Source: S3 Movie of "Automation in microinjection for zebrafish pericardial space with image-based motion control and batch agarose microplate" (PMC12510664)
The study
The authors built a robotic system that uses an image-recognition model to choose an injection point in the pericardial space (PCS) of zebrafish larvae and steers a glass needle to it. They test it with dyes and human cancer cells.

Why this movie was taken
It documents one automated run with FITC-dextran, a fluorescent reagent. Larvae are wild-type AB, 2 days post-fertilization, PTU-treated to block pigment, anaesthetised, and laid on their side in grooves of a 2% agarose plate with 12 grooves; a motorized stage rotates the plate to bring larvae into view in turn. This is a screen recording of the control software: live colour stereomicroscope view at upper left, a company logo in the sub-view area at upper right, stage, focus and pump controls below. Fluorescence was imaged separately on another microscope. The red dot is probably the software's target point; the meaning of the green numbers is not stated. The elapsed-time clock reads 00:00:00 in the first frame and 00:03:07 in the last. No scale bar.

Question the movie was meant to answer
How does the automated system target and inject each larva, and does the needle reach the intended site?

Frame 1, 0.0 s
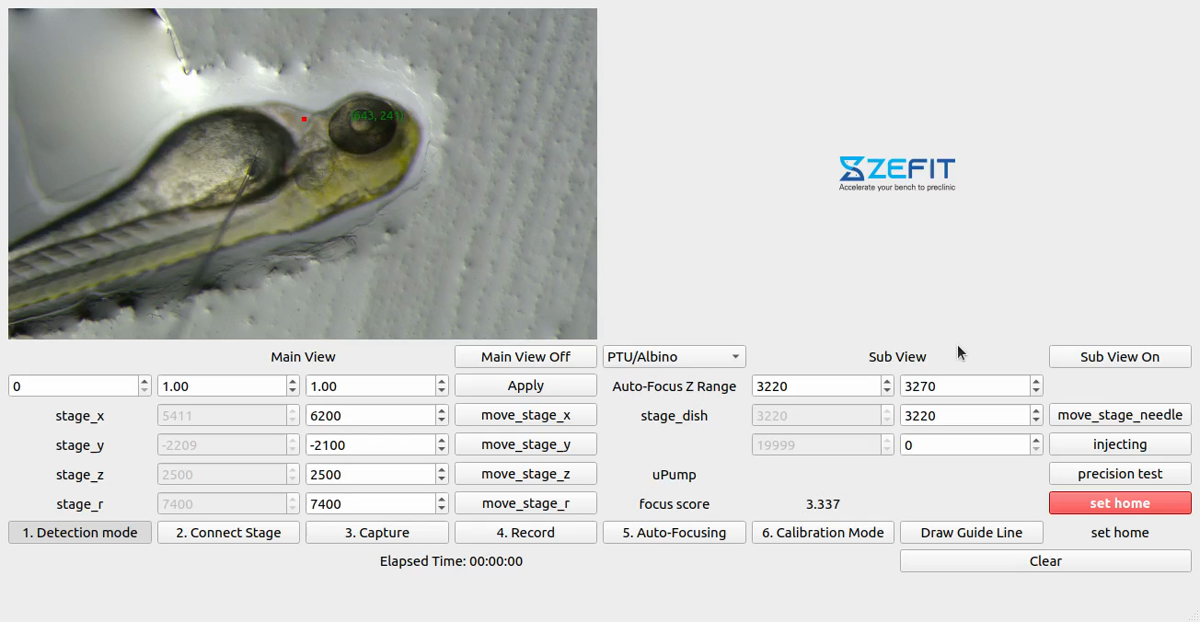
The target here is the pericardial space, the fluid-filled cavity around the heart of a 2-day-old zebrafish larva. The cavity lies ventrally between the front of the yolk and the head, behind a thin, transparent body wall, and its fluid lets the heart fill and contract freely. At this age the heart normally already drives circulation, while oxygen still enters mostly by diffusion through the skin and the yolk supplies nutrients. A needle must therefore cross the wall without tearing the heart or puncturing the yolk close behind it. FITC-dextran delivered there should at first mix with the pericardial fluid, whereas a misplaced tip would load yolk, blood or head tissue instead.

The larva lies on its side in its agarose groove, body intact. PTU has left the trunk clear enough to show the chevron-shaped muscle segments, the yolk and the round ear vesicle behind the eye. The software's dot sits in the pale pericardial region between yolk and eye. The needle crosses the trunk from the dorsal side and its tip overlies the anterior yolk, short of the dot. It is probably poised above the larva, since the tissue shows no clear indentation, but a top view cannot settle depth. Heartbeat cannot be judged from one frame.

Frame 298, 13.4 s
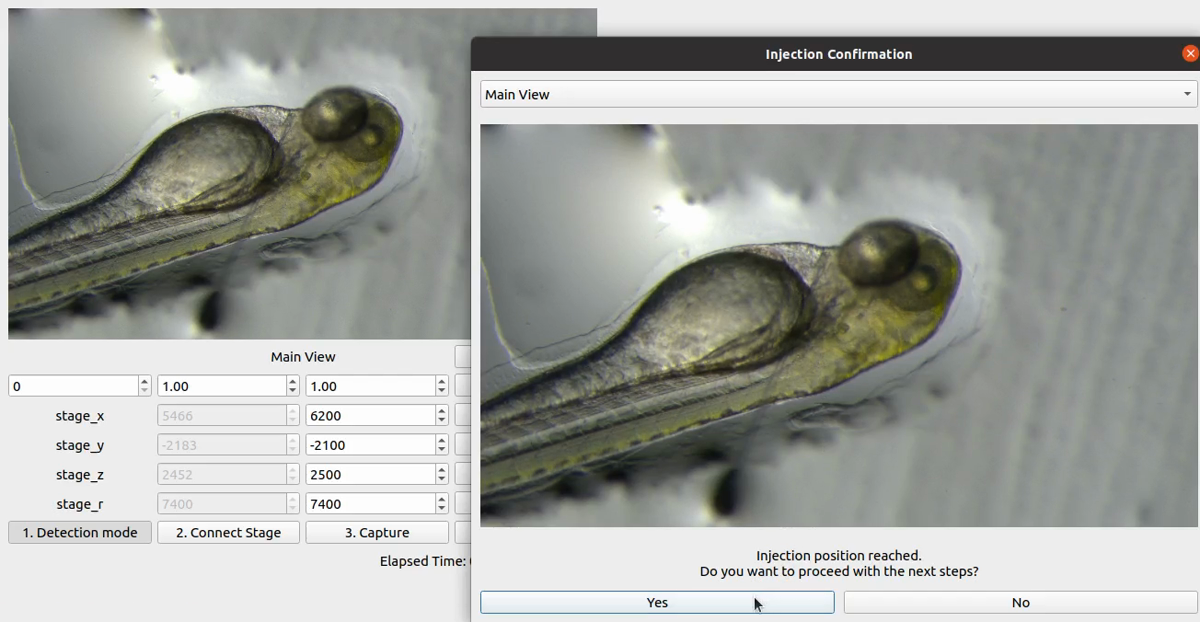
The larva yields to the needle as a whole body, turning about its long axis before any puncture can be seen. The turn starts while the needle is brought down (about 7.9 to 8.2 s), before the injection axis drives forward: the second eye edges out from behind the first and the ear vesicle fades. As the axis then reaches 20120, the two eyes stand fully apart and creases gather at the front of the yolk. Within about 0.3 s part of that turn springs back. So quick a release could be skin or groove contact giving way, even a puncture, but elastic rebound from the fast push would look the same.

The axis then backs off stepwise to 20069 and the eyes stay apart, so remaining needle load or the groove probably holds the rest. The pericardial region keeps flickering while the head is still, so the heart is beating. A faint line crosses the head side of the cavity, probably the shaft, though a fold would look similar.

"Injection position reached" reports where the machine is, not proof of entry. No swelling or yolk leak is evident.

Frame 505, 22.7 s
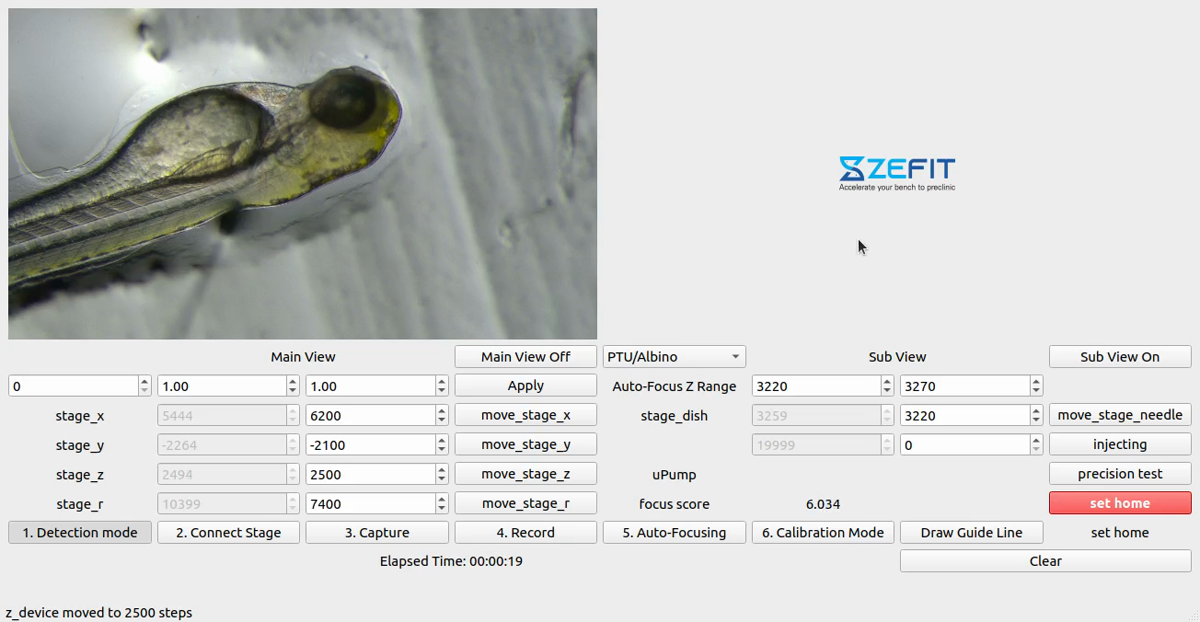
The first larva rolls most of the way back once the needle leaves, so needle load, not only the groove, was holding its turn. As the injection axis drops from about 20070 to 19500 (13.5 to 14.2 s), the second eye slips back behind the first and the pericardial wall, straight under load, dips beside the eye again. The faint line across its cavity disappears with the needle, which suits a shaft better than a fold. Recovery this fast in an anaesthetised animal is probably passive recoil. No swelling, spreading blood or yolk leak shows before the plate turns from 7400 to about 10400.

A second larva comes into view, closer to a true side view, with one eye largely covering the other, which leaves the pericardial space open between yolk and eye. The software briefly marks its dot there as the needle comes in from the dorsal side. The shaft is seen outside the back but becomes hard to follow over the body, near a dark line at the front of the yolk, which could be local pressure or a tissue boundary at a new focus. The animal makes no obvious escape movement, and neither entry nor delivery is shown.

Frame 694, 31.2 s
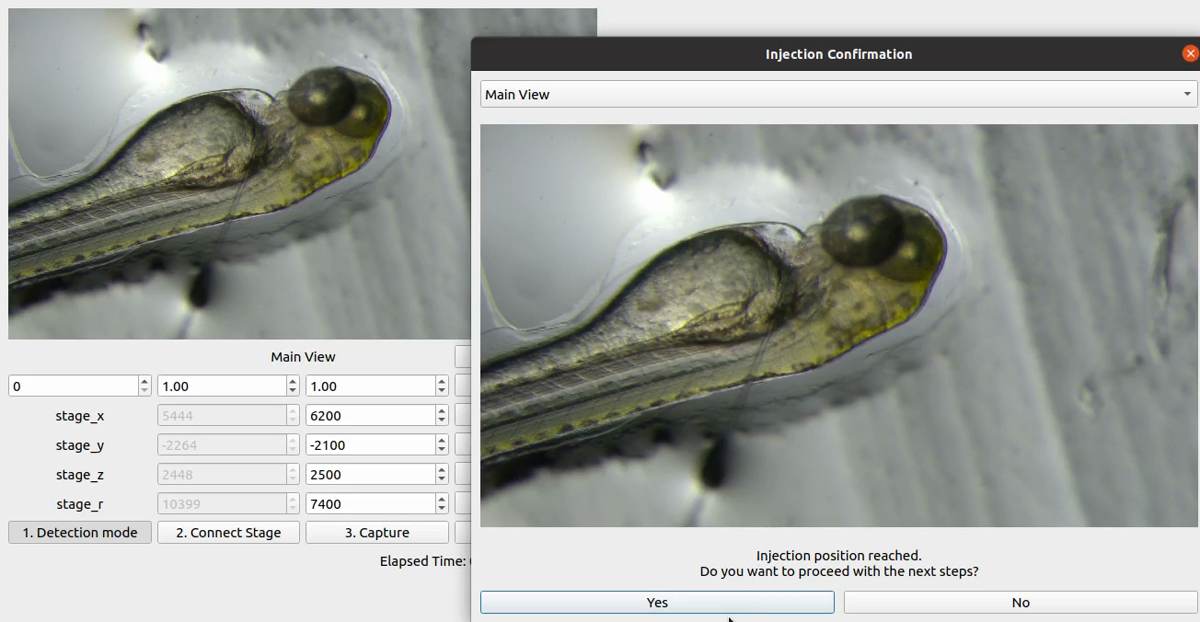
The second larva yields much as the first did, rolling about its long axis. The hidden second eye already emerges as the needle is brought down, before the injection axis drives forward, and the turn deepens as the axis goes on to about 20140. The front of the yolk darkens and creases around the needle's path across the back.

The axis then backs off stepwise to about 20007. The larva keeps its rolled posture, but the clear ventral edge of the pericardial space changes from a low, flat profile to a rounded dome. The dome forms during the back-off and then holds its depth for several seconds while the needle rests, so the thin wall is probably recoiling as load eases, with fluid redistributing, rather than still filling. A little added fluid or a changed viewing angle could look similar. The waiting prompt does not rule delivery out: in the same system's phenol red and trypan blue runs, dye fills the space while the prompt is still up.

Tissue beneath the dome flickers while the head stays still, so the heart keeps beating. The shaft's tip is not resolved, and no leak is evident.

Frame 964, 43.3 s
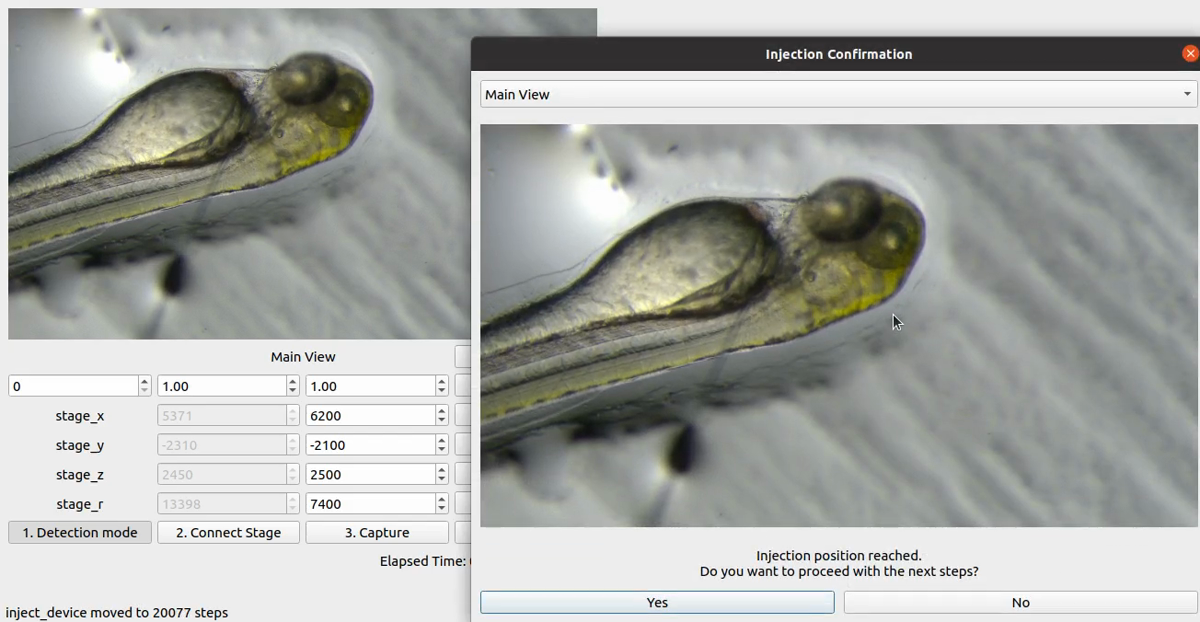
The third larva is now under the needle and turns in its groove as the first two did. The second larva leaves still partly rolled after the injection axis retracts to 19500, so its groove or the wet agarose, not the needle, probably holds that posture. It keeps its domed wall and shows no obvious leak; delivery there is unproven.

The new larva first lies with one eye hiding the other, and the software marks the pericardial region between yolk and eye. The second eye begins to show as the axis drives to about 20140, stands clear by 20120 and stays clear as the axis steps back to 20077, so the turn survives the first 60 steps of back-off. The needle's faint shadow crosses the back toward the front of the yolk.

The ventral pericardial wall runs nearly straight from yolk to eye, without the second larva's dome, so no swelling is evident. A small reddish patch at the yolk's front edge is probably blood at the heart's venous inlet. It looks confined, though a small bleed cannot be excluded. Entry remains unresolved.

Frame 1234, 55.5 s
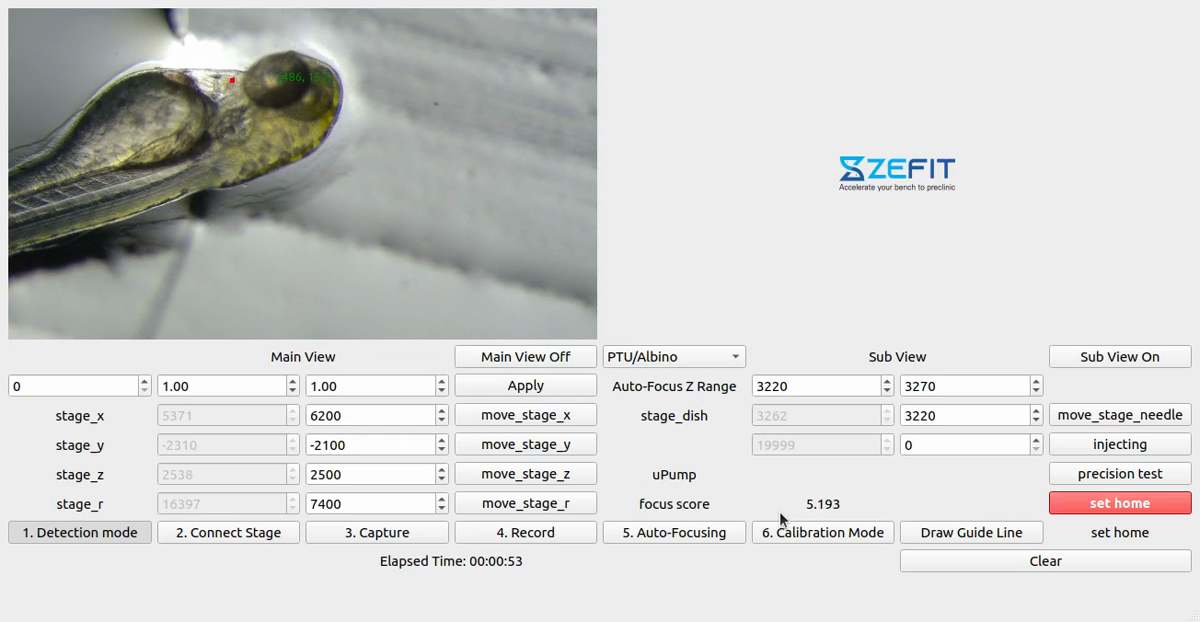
The third larva rolls back toward its side-lying posture as the needle's push eases, so its turn was largely reversible. As the injection axis backs off from 20077 to 19997, the exposed second eye slips back behind the first, and the overlap persists after retraction to 19500.

The needle now probably lies within the pericardial space in projection. Two fine parallel lines continue the shaft's path past the yolk into the clear cavity, hold there while the needle rests, and vanish as it withdraws at about 49 s. A top view cannot prove depth. Tissue in the cavity flickers beside the lines while the head is still, so the heart is beating next to the needle.

The ventral wall, straight under load, becomes a low dome as it relaxes. The reddish patch becomes a darker band along the yolk front, probably blood collecting at the heart's venous inlet after compression. It does not spread, and no yolk leak is evident; delivery remains unproven.

A fourth larva now lies with its eyes mostly overlapping and the target dot just inside its ventral wall. The injection axis is back near 20000, without clear deformation.

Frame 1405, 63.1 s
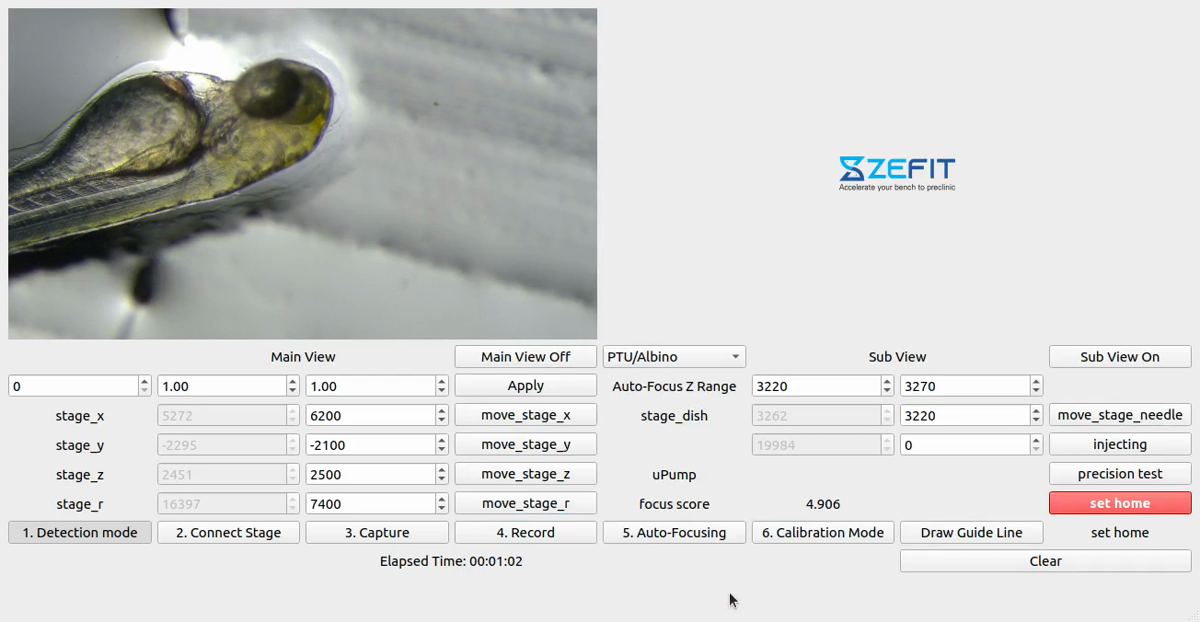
The fourth larva turns only briefly under the needle. As the injection axis drives from 19999 to about 20120, the second eye comes partly into view at about 58.2 s, then slips back over the next seconds as the axis steps down through 20088 to about 20018, while the trunk muscle segments remain in side view. Probably its groove supports it better, or the needle crosses closer to its long axis and twists it less. A dark crease at the front of the yolk suggests local compression.

As the load eases, the pericardial wall dips toward the eye rather than doming as in larvae two and three, so the dome is not an inevitable result of back-off. Reddish tissue that lay in mid-cavity before the needle is no longer obvious there, while a patch on the ventral front of the yolk, present from the start, persists. Blood has probably been pressed out of the heart toward its venous inlet, though a change of view could contribute. The cavity deepens only slightly while the needle rests and still flickers, so the heart is beating. No spreading bleed or yolk leak is apparent; entry and delivery remain unproven.

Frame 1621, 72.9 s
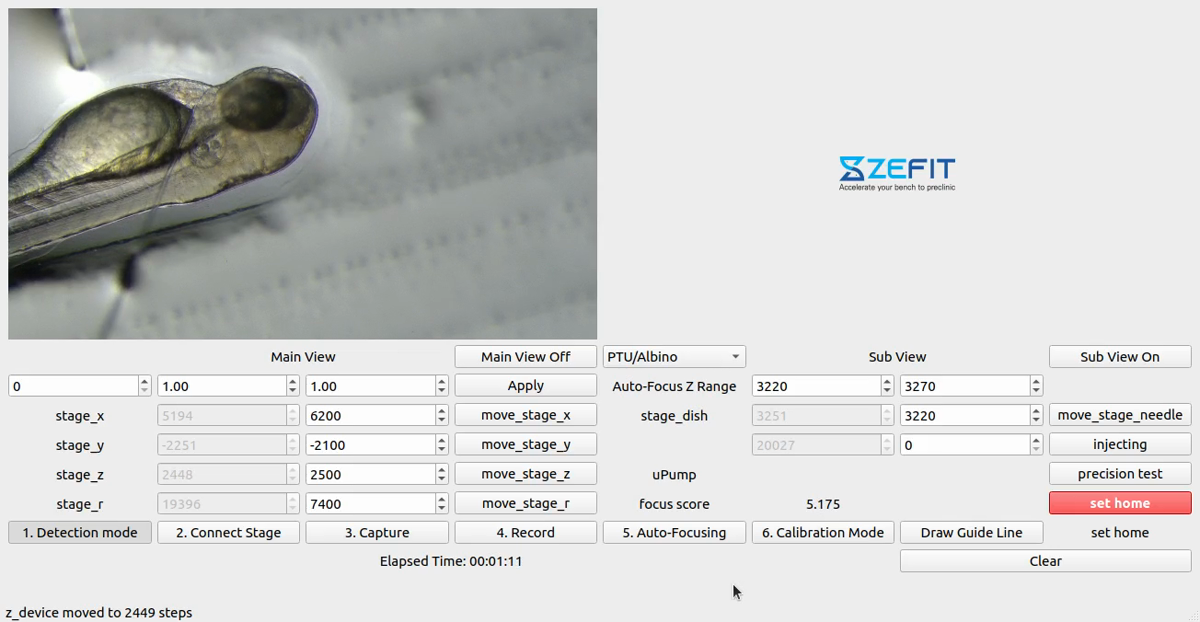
The fifth larva is only beginning to take the needle's load, and so far it has not turned. As the injection axis advances from about 20000 to 20027, one eye still hides the other and the ear vesicle stays behind the eye, whereas the first larva lost its ear vesicle as it rolled. The needle shaft now crosses the back as a thin line toward the front of the yolk, where the yolk margin looks darker and more angular. Local indentation is possible, but refocusing at the same time sharpens both shaft and margin, so contact is unproven.

The software had marked the pericardial region beside the eye. A faint pinkish area there is probably blood in or near the heart. The ventral wall stays low, without swelling.

The fourth larva left with its confined reddish patch and no evident leak. Its yellowish head tint is probably xanthophore pigment, which PTU spares, rather than proof of FITC-dextran.

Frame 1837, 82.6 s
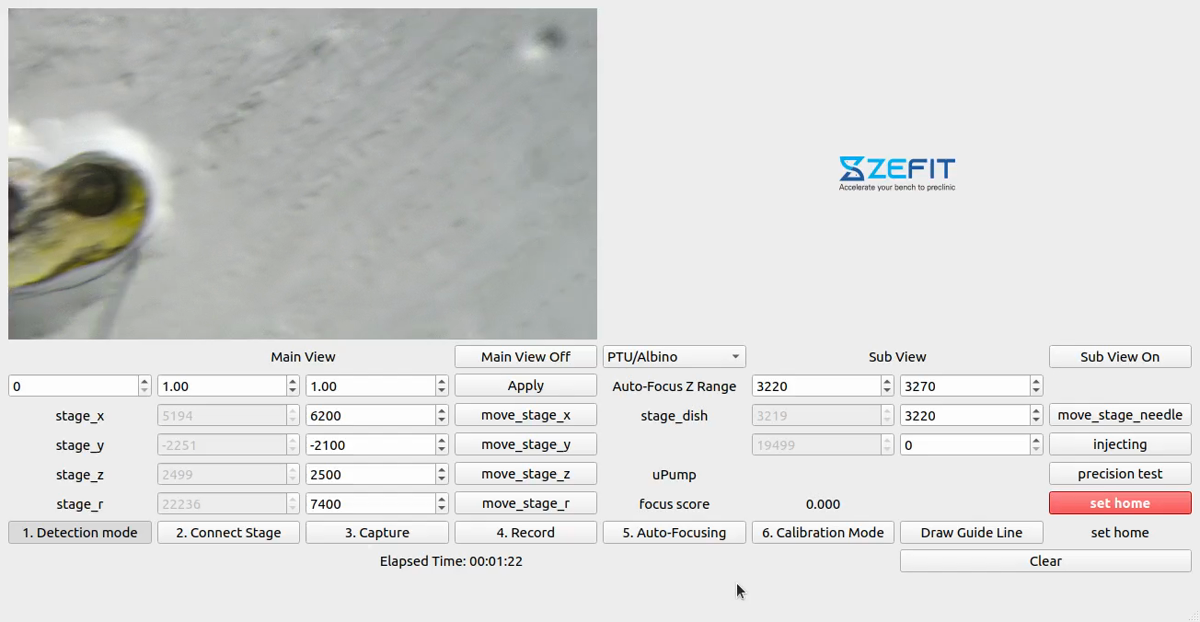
The fifth larva turns once the load rises, then largely rolls back. As the injection axis drives from 20027 to about 20120, the hidden eye emerges within 0.3 s, the ear vesicle is lost and the front of the yolk looks pinched; with back-off to 19983 the eyes overlap again and the ear vesicle reappears. The limp, anaesthetised body is probably recoiling passively.

The pericardial space then enlarges while the needle rests. Between about 76 and 78.7 s, with the axis held near 19983, the clear depth beneath the wall grows by about a third, and the space stays larger than before the needle came once it withdraws. Injected fluid is the likeliest cause, since dye enters during this same pause in the system's phenol red and trypan blue runs, but slow recoil of yolk and head could contribute.

Blood, earlier spread through mid-cavity, now forms a darker band on the yolk front, probably at the heart's venous inlet. The heart still beats as a flicker in the cavity, and no bleed or yolk leak shows.

A sixth larva is arriving; its vivid yellow head is probably xanthophore pigment.

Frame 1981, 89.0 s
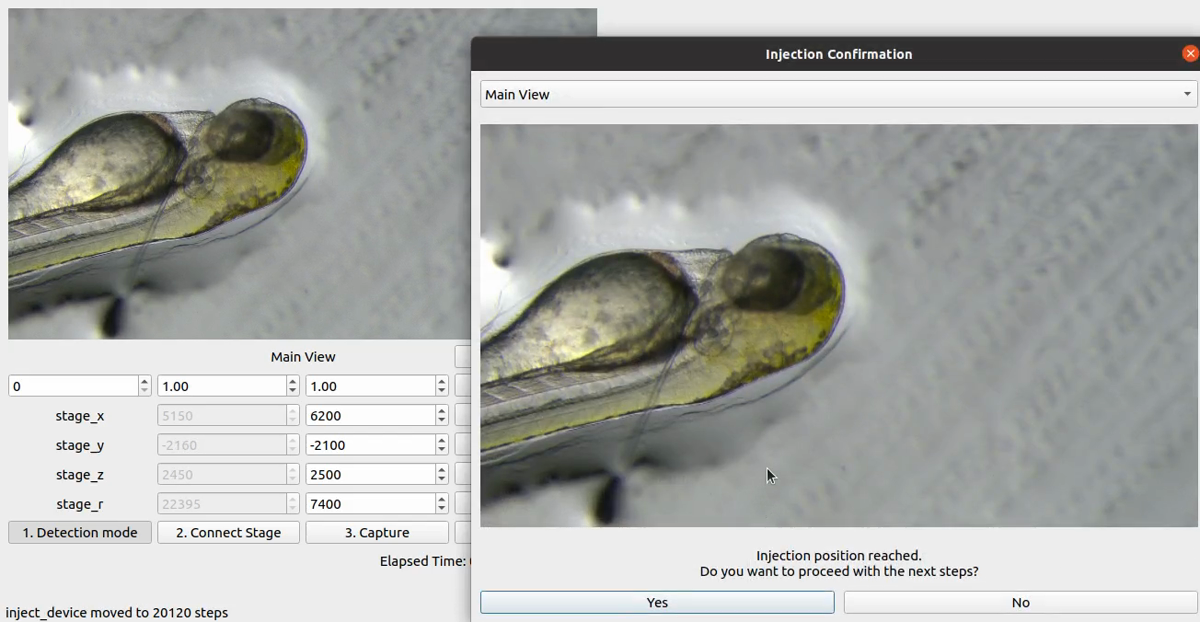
The sixth larva takes the needle's push with little turning, even though the injection axis drives from 20000 to nearly 20140 before settling at 20120, the same travel that exposed the second larva's hidden eye. One eye still largely covers the other and the ear vesicle stays visible behind it. How far an animal rolls therefore does not follow needle travel alone. Groove fit and where the needle crosses the body probably matter too, and easier penetration could also spare the body from turning.

The shaft crosses the back toward the front of the yolk, whose edge looks dark and angular. Local compression is plausible, but refocusing just before the advance also sharpened that edge. The ventral pericardial wall runs nearly straight from yolk to eye, without swelling. Reddish tissue that filled mid-cavity before the push is now reduced to a band at the yolk's ventral front, probably blood pressed back toward the venous inlet, with no evident spread or yolk leak.

The yellow on head and back was present before the needle advanced, supporting xanthophore pigment over injected dye. The tip remains unresolved, so entry is unproven.

